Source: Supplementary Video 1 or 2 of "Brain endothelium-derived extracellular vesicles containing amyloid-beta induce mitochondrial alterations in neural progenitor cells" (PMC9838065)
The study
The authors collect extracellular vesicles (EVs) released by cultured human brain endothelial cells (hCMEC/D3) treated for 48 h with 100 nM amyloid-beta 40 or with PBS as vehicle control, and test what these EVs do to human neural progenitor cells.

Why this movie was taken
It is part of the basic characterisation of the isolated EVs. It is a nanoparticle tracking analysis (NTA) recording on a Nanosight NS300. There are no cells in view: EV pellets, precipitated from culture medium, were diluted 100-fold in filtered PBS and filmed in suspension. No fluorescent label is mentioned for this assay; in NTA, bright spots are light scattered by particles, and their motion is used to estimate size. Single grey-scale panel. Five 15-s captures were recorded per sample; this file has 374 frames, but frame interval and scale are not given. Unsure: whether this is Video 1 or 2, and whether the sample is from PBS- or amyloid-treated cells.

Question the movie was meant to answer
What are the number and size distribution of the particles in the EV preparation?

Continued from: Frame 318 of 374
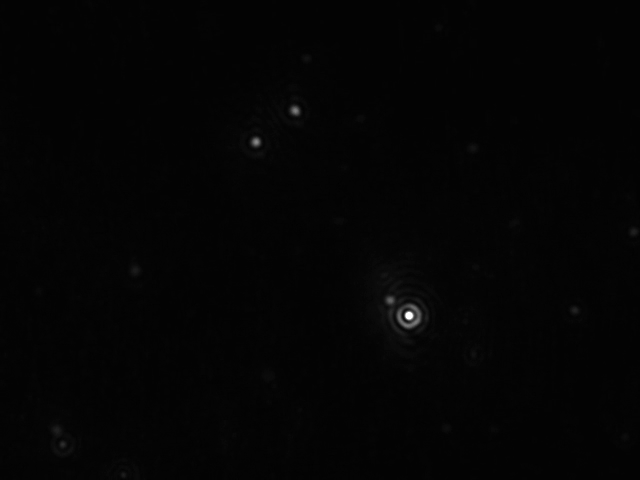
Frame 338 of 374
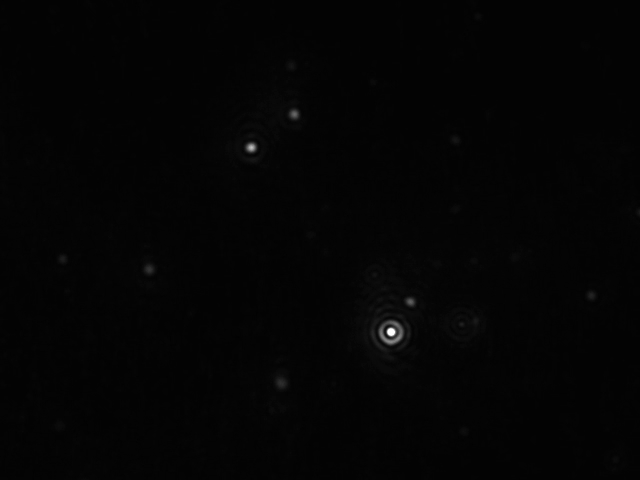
Independent diffusion carries the brightest particle and its dim neighbour past each other. Their gap holds at first, narrows by about a quarter to a third as the dim one crosses above, then doubles as it emerges on the opposite side. The bright one moves down and backwards relative to the dim one, which mostly moves across, so firm binding is again unlikely; a slack or brief contact is not excluded. The vesicles near the lower corner also part, their gap more than doubling before the ringed one is lost from view, supporting a chance pass. Conversely, a broad-ringed and a sharper particle beyond the brightest converge until their scatter overlaps, without evidence of adhesion; their unequal rings suggest different depths.

The two strong scatterers above first dim separately, then are weak together before recovering. The brightest's core is saturated, so its apparent steadiness is a poor control for illumination; the fainter particles, which show no common change, are a better one. Tumbling remains plausible. Elsewhere, headings differ, and a spot on the far flank gradually emerges, probably entering the observed depth.

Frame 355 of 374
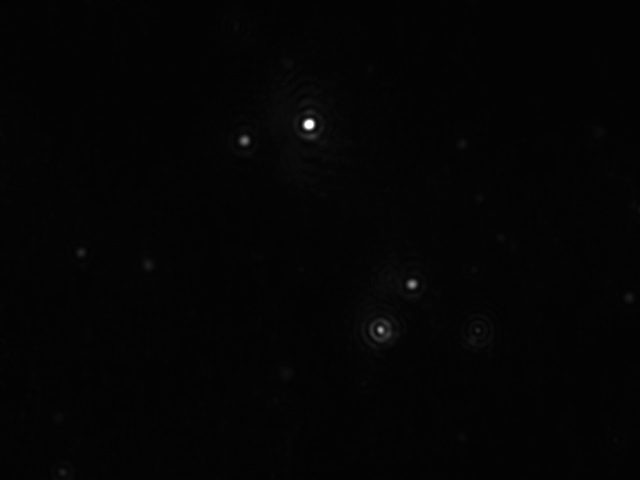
The brightest scatterer again shows that it is not a steady, simple round vesicle. It stays strong at first, then its core becomes slanted and it weakens, recovers, and drops abruptly to about half, as in its earlier brief dips, while its flank neighbour brightens. Of the two strong scatterers above, one flickers repeatedly and ends as the strongest in view as the other weakens. These opposite changes argue against a common illumination change. The bright particle may be an irregular aggregate or interfering pair that is turning.

Its gap to the neighbour widens early, pauses, then widens again, ending about half as large again, so passive separation remains likelier than binding. Several faint particles move one way, one near the far edge quite persistently, while the brightest moves the opposite way; any shared drift is only partial.

The overlapping pair beyond the brightest proves to be two particles: the sharper one sinks behind the broad-ringed one's core and comes out on the opposite side. Swapping sides this way suits a pass at different depths, though they have not yet parted. The blurred spot below fades abruptly.

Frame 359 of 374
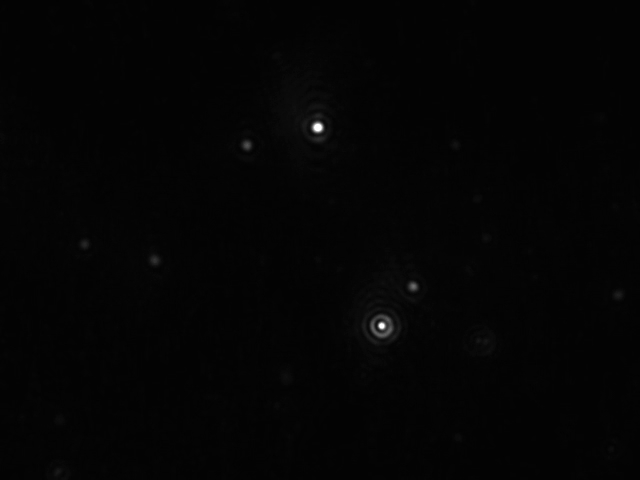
The brightest particle's fading at frame 355 was only momentary. Its scatter jumps back to a strong, nearly round core within one frame, almost in place, and stays strong. In that same step the strong scatterer above loses more than half its scatter, then recovers over the next two frames. Opposite swings cannot come from one shared change in illumination; rotating irregular aggregates or interfering close pairs remain likelier, although scatter alone cannot tell them apart.

The gap to the flank neighbour narrows by only about a tenth, too little to suggest binding. In the overlapping pair beyond them, the sharper core slides from below the broad-ringed one round to its side, so the two do not keep a fixed geometry within one frame set; both dim as they overlap most closely. They may be lingering at different depths or loosely in contact, but a rigid join looks unlikely.

Particles on opposite flanks move inward, while vertical headings differ, so uniform flow does not explain the motion.

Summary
Brain endothelial cells release vesicles that, once isolated in PBS, are moved by thermal collisions with water. Smaller ones diffuse faster, so tracking can give size. If the file is one 15-s capture, frames are about 0.04 s apart. Sparse particles of very unequal scatter (frame 1) diffuse throughout. A slow shared flow is added: to one side until about frame 46, little through the next hundred frames, then intermittently to the other side from about 140 to 318, strongest between 221 and 259 (8.9-10.4 s). The companion recording drifts steadily and faster. Particles also enter and leave the observed depth. Close encounters come apart: a pair above the brightest particle overlaps by frame 140 (5.6 s) and separates by 156 (6.2 s), another near a lower corner parts by 303 and again by 338, and a pair beyond the brightest overlaps from about 338 and separates by 374. The brightest particle passes across a flank neighbour without carrying it along (303-318). Both strong scatterers flicker almost in place throughout, the brightest with brief deep dips (frames 59, 85, 355) and a long dim spell (about 225-250). I see no certain lasting aggregation.

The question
The movie answers this partly. It shows a sparse, countable suspension: roughly 20-33 particles are detectable at once, 11-19 of them clear, with only a few strong. That is near the low end of the 20-60 per field advised for vesicle tracking (PMC3760643). Mobility is heterogeneous. With drift allowed for, the second-brightest particle diffuses about four times more slowly than the median well-tracked particle, which by Stokes-Einstein means an apparent diameter about four times larger; the brightest is only about one and a half times larger. Brighter particles diffuse more slowly on average, but brightness ranks them poorly. Absolute diameters and concentration need the pixel scale, frame interval, temperature, viscosity, observed volume, dilution correction and all five captures. Ring width does not measure diameter. Scatter cannot confirm that particles are vesicles, and this tracking method cannot tell vesicle aggregates from large vesicles (PMC3760643). Nothing here shows an effect of amyloid-beta.

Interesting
1. Strong scatterers flicker from frame to frame, independently of each other and of the faint particles (frames 85, 221, 355-359), so illumination is not the cause. One near an edge shows a double core at changing angles and striped rings (frames 171-201). They may be tumbling irregular aggregates, possibly clumped by precipitation; interfering close pairs could look alike. Confidence is moderate that they are not simple round vesicles. Cryo-electron microscopy, and tracking of vesicles isolated by size-exclusion chromatography, would test this.

2. The resolved encounters end in separation (frames 89, 156, 303-338, 374), suggesting that the vesicles do not readily stick in PBS. Confidence is moderate, because many pairs have unlike rings and were probably passing at different depths. Longer recordings, a dilution series and two-colour membrane labelling could measure aggregation.

3. The second-brightest particle is unusually slow and the most strongly flickering, which fits one large aggregate (whole track). Confidence is moderate; a nearby wall would also slow it. Tracking at known depth, before and after gentle dispersal or filtration, would separate these.

